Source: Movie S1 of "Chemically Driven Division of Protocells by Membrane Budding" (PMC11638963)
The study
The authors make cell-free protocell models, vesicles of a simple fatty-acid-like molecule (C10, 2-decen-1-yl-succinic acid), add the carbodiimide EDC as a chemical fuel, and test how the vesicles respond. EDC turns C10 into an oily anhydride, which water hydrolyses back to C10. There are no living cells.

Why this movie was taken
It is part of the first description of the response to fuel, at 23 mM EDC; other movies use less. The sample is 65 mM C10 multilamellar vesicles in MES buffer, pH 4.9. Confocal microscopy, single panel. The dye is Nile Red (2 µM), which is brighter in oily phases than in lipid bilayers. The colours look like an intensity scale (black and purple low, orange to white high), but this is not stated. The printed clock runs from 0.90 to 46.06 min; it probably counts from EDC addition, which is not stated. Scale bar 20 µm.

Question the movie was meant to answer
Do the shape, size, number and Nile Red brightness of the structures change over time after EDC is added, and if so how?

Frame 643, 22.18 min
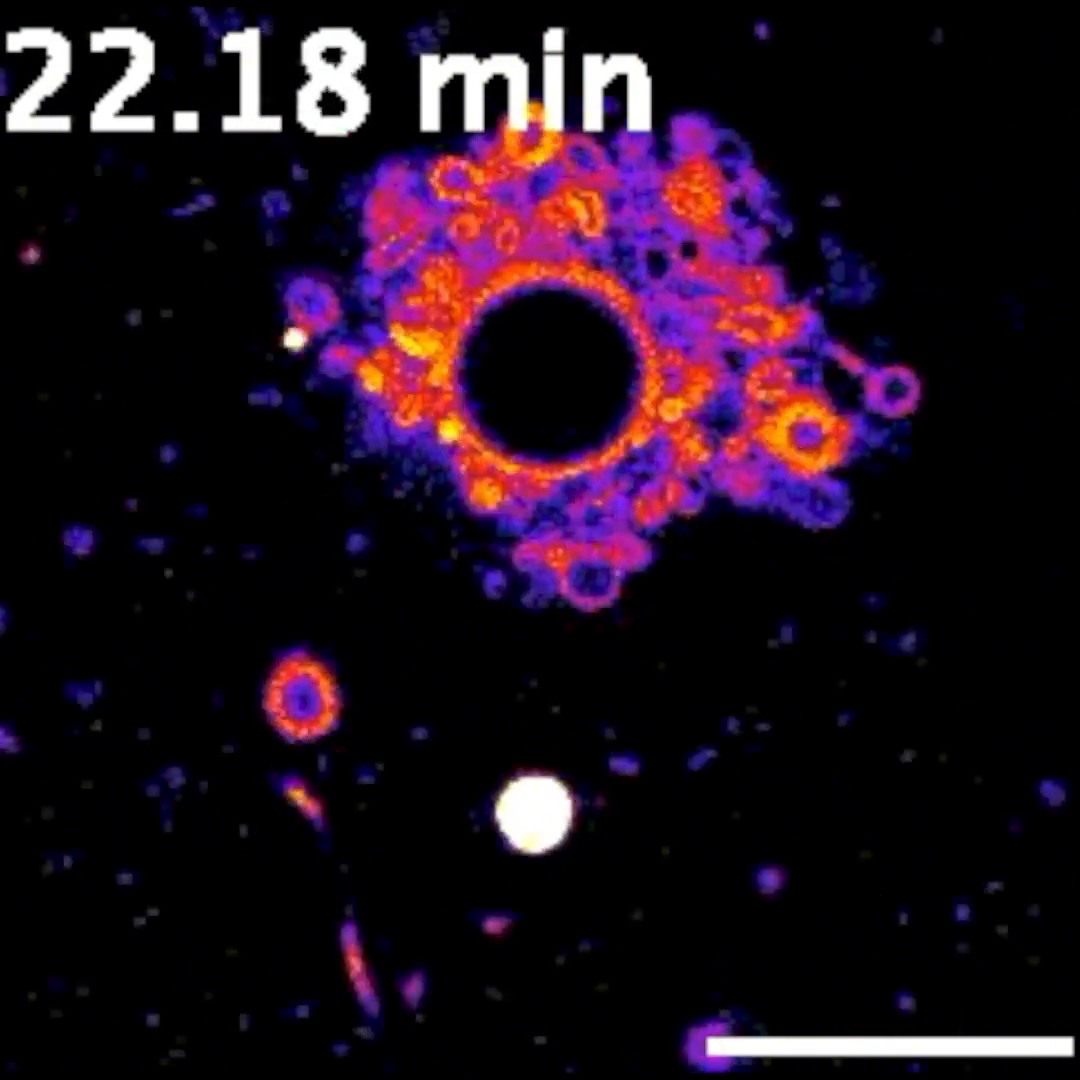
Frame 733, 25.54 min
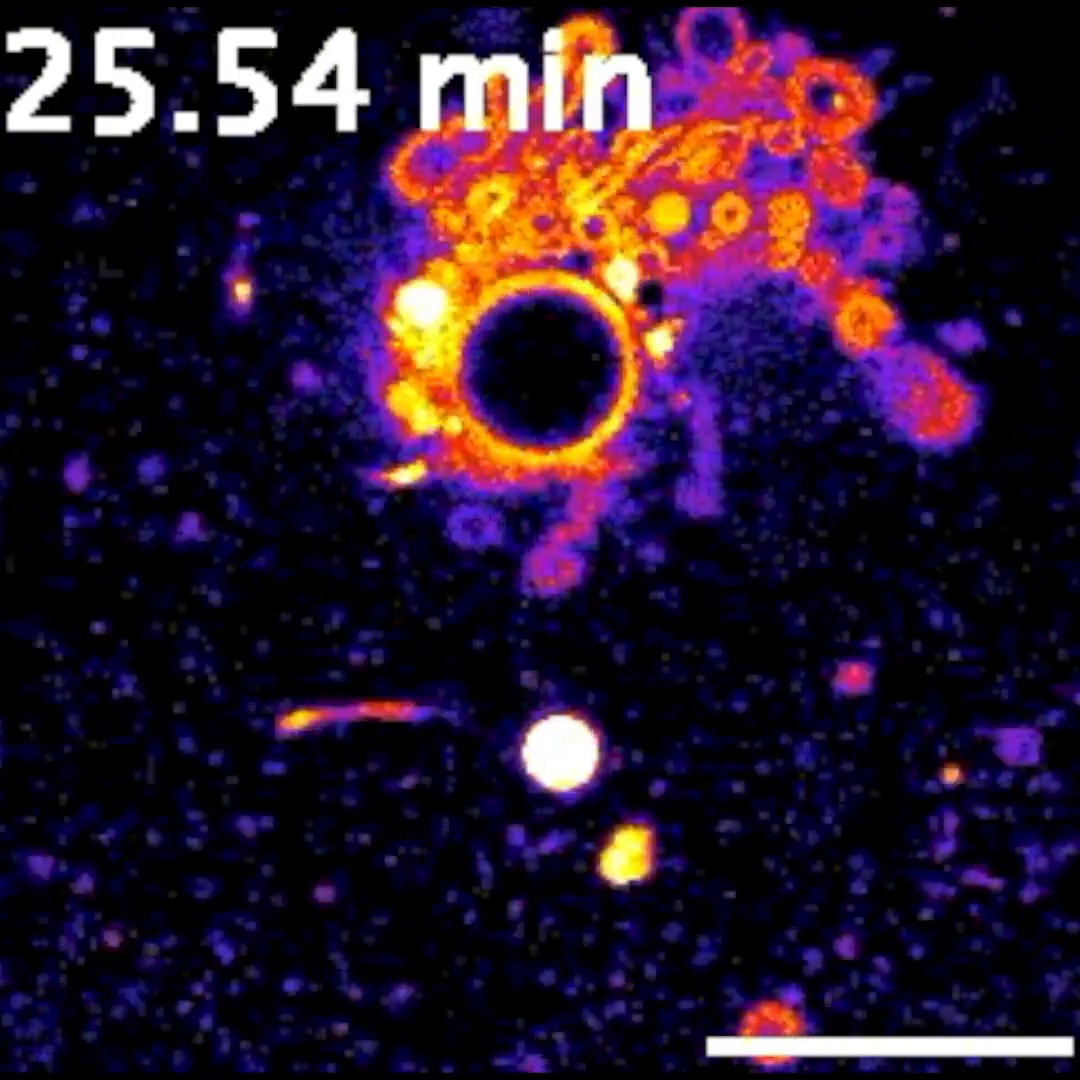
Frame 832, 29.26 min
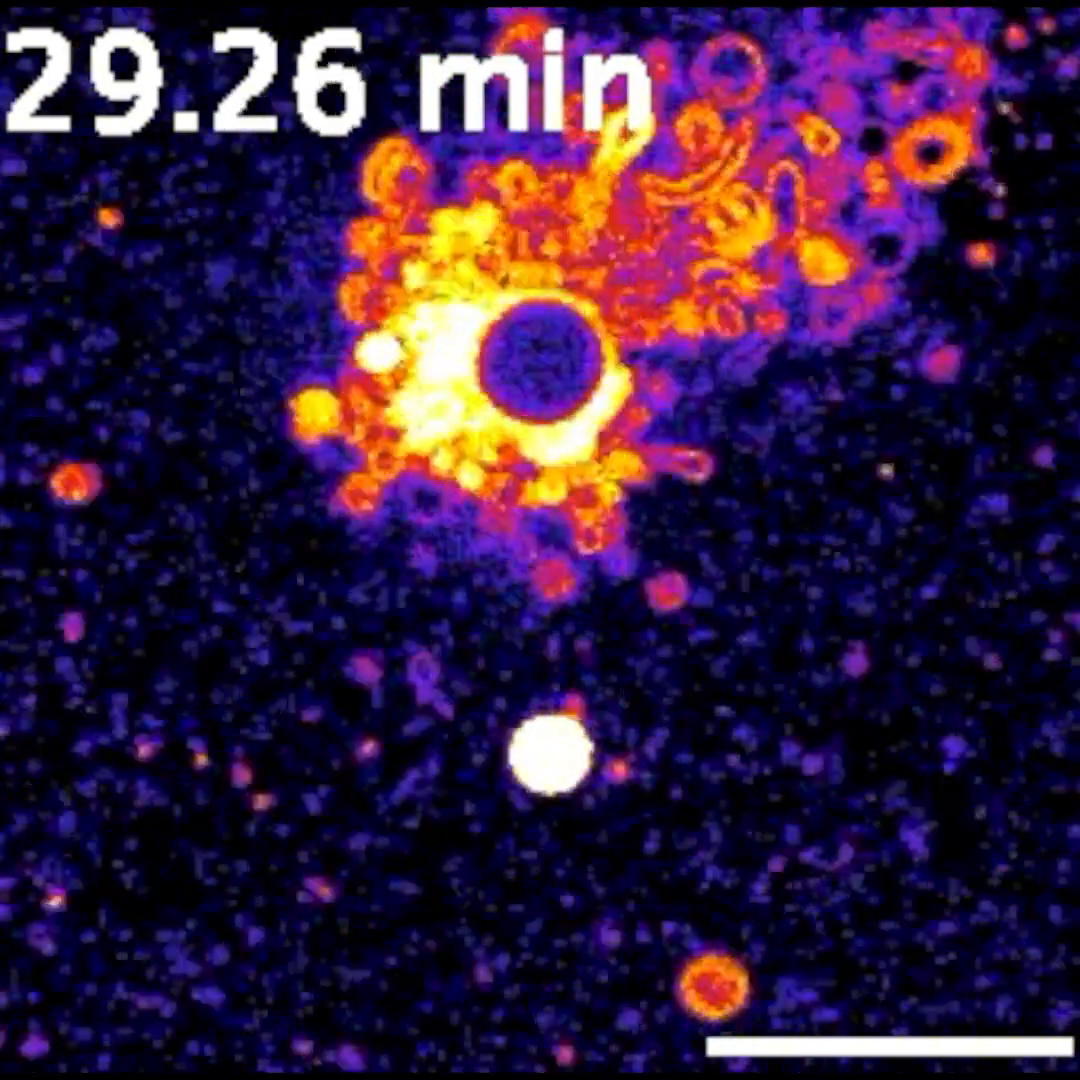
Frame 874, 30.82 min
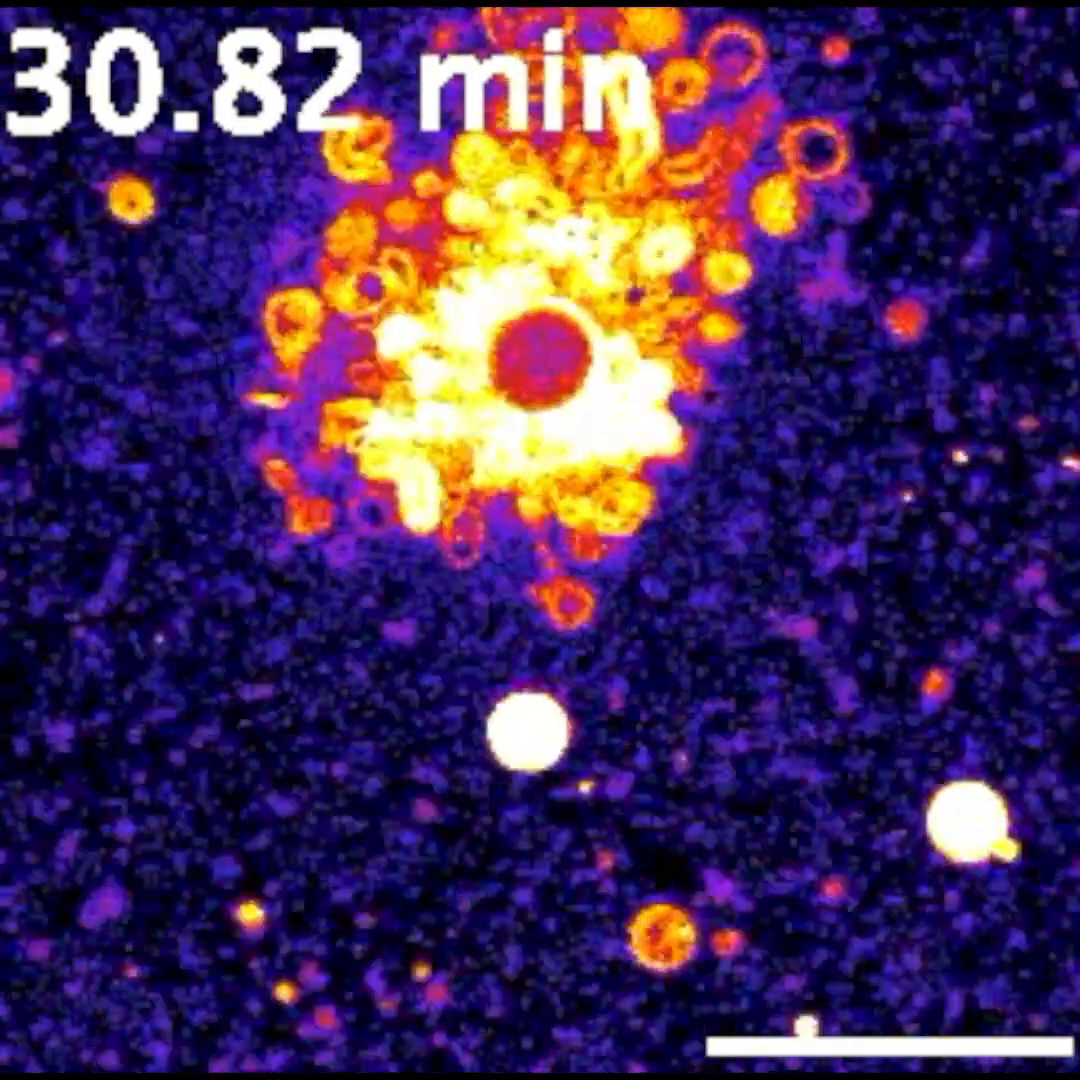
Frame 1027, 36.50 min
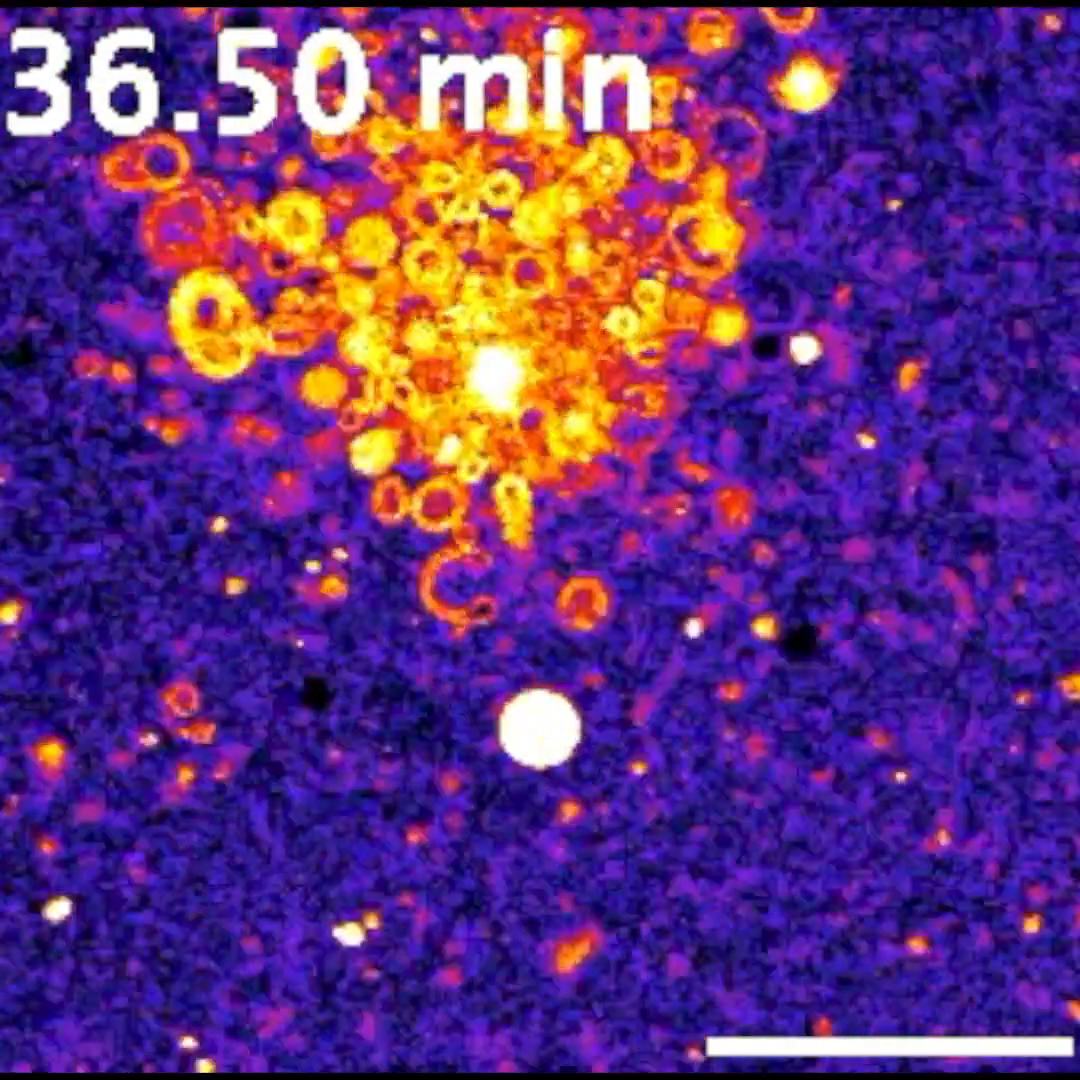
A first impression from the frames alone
A vesicle appears to approach the saturated sphere faster as it gets closer, then stays in contact for about two minutes without fusing. Seen in frames: read roughly off the sheets, the centre distance between what looks like one ~3 µm vesicle and the sphere is ~19 µm at 25.54 min, ~18 at 28.00, ~16 at 29.26, ~13 at 30.82, ~7 at 31.80 and ~4 (contact) at 33.14 min. The vesicle then sits at a different point on the sphere's edge at 34.40 min and leaves intact after 34.62 min. Established knowledge: oily droplets that dissolve or react in surfactant solution can set up Marangoni or diffusiophoretic flows that draw in neighbours. Inference: if the sphere still releases C10 or anhydride, it could be attracting the vesicle. The notes record the contact, but not the long approach or its apparent acceleration. A shared drift past a held sphere is the main alternative: a second sphere also moves in the same general direction between 30.82 and 31.80 min.

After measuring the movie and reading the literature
Drifting vesicle bumps a stuck oil sphere
In the one event filmed, a small vesicle moves up to a bright oily sphere, rests against it for about two minutes and slides off intact; many free bodies far from the sphere drift the same way at that time, so attraction by the sphere is not needed to explain it.

What could not be tested comes first. There are no inert beads, no spent-fuel control and no second independent event, and subtracting local drift near the sphere leaves too few bodies (1-4 per side and period). This is one vesicle and one sphere, seen in S1 and in S2, a wider view of the same specimen.

The encounter is real. Centre distance falls from 18-20 µm to contact at 32.49 min, stays at 3.98 ± 0.05 µm in 19 frames until 34.61 min, and grows again. The vesicle had rested beside the scale bar for minutes before. The approach is not a smooth acceleration: almost none until 28.3 min, then 2 µm/min, a stall near 14.5 µm, 6.6-7.4 µm/min from 30.7 min, and 3.9 µm/min over the last 2 µm.

Other bodies suggest drift rather than pull. In S2, more than 40 µm from the sphere, 64 of 101 directed tracks at 30-36 min go up-left, against 3-13 of 38-55 when frames are shuffled. Before 29 min only 17 of 65 do. The two clocks differ by about 0.7 min, so the drift begins near the vesicle's jump in speed. In S1 frames 850-1000, 12 of 16 mobile bodies right of the sphere get closer, but only 1 of 10 on its left; attraction should draw in both. Two of two large passing bodies are not captured.

Several measurements weaken this. Most bodies barely move, so the unselected mean drift is only about 1.4 µm/min at 30-32 min. At 32-34 min 19 of 42 directed tracks are up-left. The vesicle peaks at 8 µm/min, above the far mean, though the two passing bodies were faster. Right-side residuals lean weakly toward the sphere and left-side ones away. Small spots gave no usable drift.

The contact fits an obstacle in a current: the vesicle sits at the lower right, facing the drift, rolls underneath and leaves up-left at 18-20 µm/min. Weak adhesion cannot be separated from pressing. What starts the drift is untested.

The paper says large droplets are pinned to the glass, and Figure S15 shows five larger vesicles touching without fusing at the same fuel level, with agitation. Text, Figure 1 and Figure S9 do not describe the encounter. I rate drift past a stuck sphere at about 85% and attraction at about 8%; interest is low.

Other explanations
Attraction by the sphere (Marangoni or diffusiophoretic): about 8%. For: net approach, speed above the far mean, weak inward residual on the right (n=4 in all). Against: almost no approach for over 3 min at 18-20 µm, a stall at 14.5 µm, slowing over the last 2 µm, 9 of 10 bodies on the left recede, departure faster than approach.
Weak adhesion on contact: about 25% as an added detail, not exclusive. For: 2.1 min at constant distance. Against: pressing by drift is enough; no visible tether.
Flow driven by collapse of the mother droplet at about 31-32 min, as the cause of the drift: about 10%. For: timing. Against: S2 tracks across the field run up-left, not radially to this mother.
Mistaken linking of different vesicles: about 2%. Against: same size and look in closely spaced frames in both movies.
Registration or focus artefact in the relative motion: about 3%. Against: both bodies stay sharp and S2 shows the same motion.

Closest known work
PMC11638963 (source, opened): nearest. Same sample and movie; pinned droplets and non-fusing contacts are reported. What is left as new is only the timing of one drift-borne contact at about 32-35 min.
PMC11223496 (opened, passages): simulation and theory of chemically fuelled condensates moving in fuel and waste gradients. Same: fuelled droplets could move directionally. Differs: imposed gradients; ours is shared motion of bodies on both sides.
PMC12144871 (abstract opening only): reactive oil droplets attract others at an air-water interface.
PMC10416570 (abstract opening only): liposomes moved by salt gradients in microchannels.
Four searches gave no paper on this encounter.

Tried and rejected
First vesicle tracker misplaced the vesicle by up to about 30 px; replaced. Small-spot displacement histogram: weak, inconsistent peaks and no positive control, so its null is not counted as evidence of no drift. First S2 tracking used a slightly wrong scale (5.12, not 5.38 px/µm); redone. Earlier S2 means used only directed tracks; rechecked with unselected tracks and shuffled frames. S1 frames 1000-1282 no longer show the left drift: left (+3.9±2.3,-1.0±1.9), 6 of 10 closer; right about zero, 8 of 19 closer, as expected if the drift was temporary.

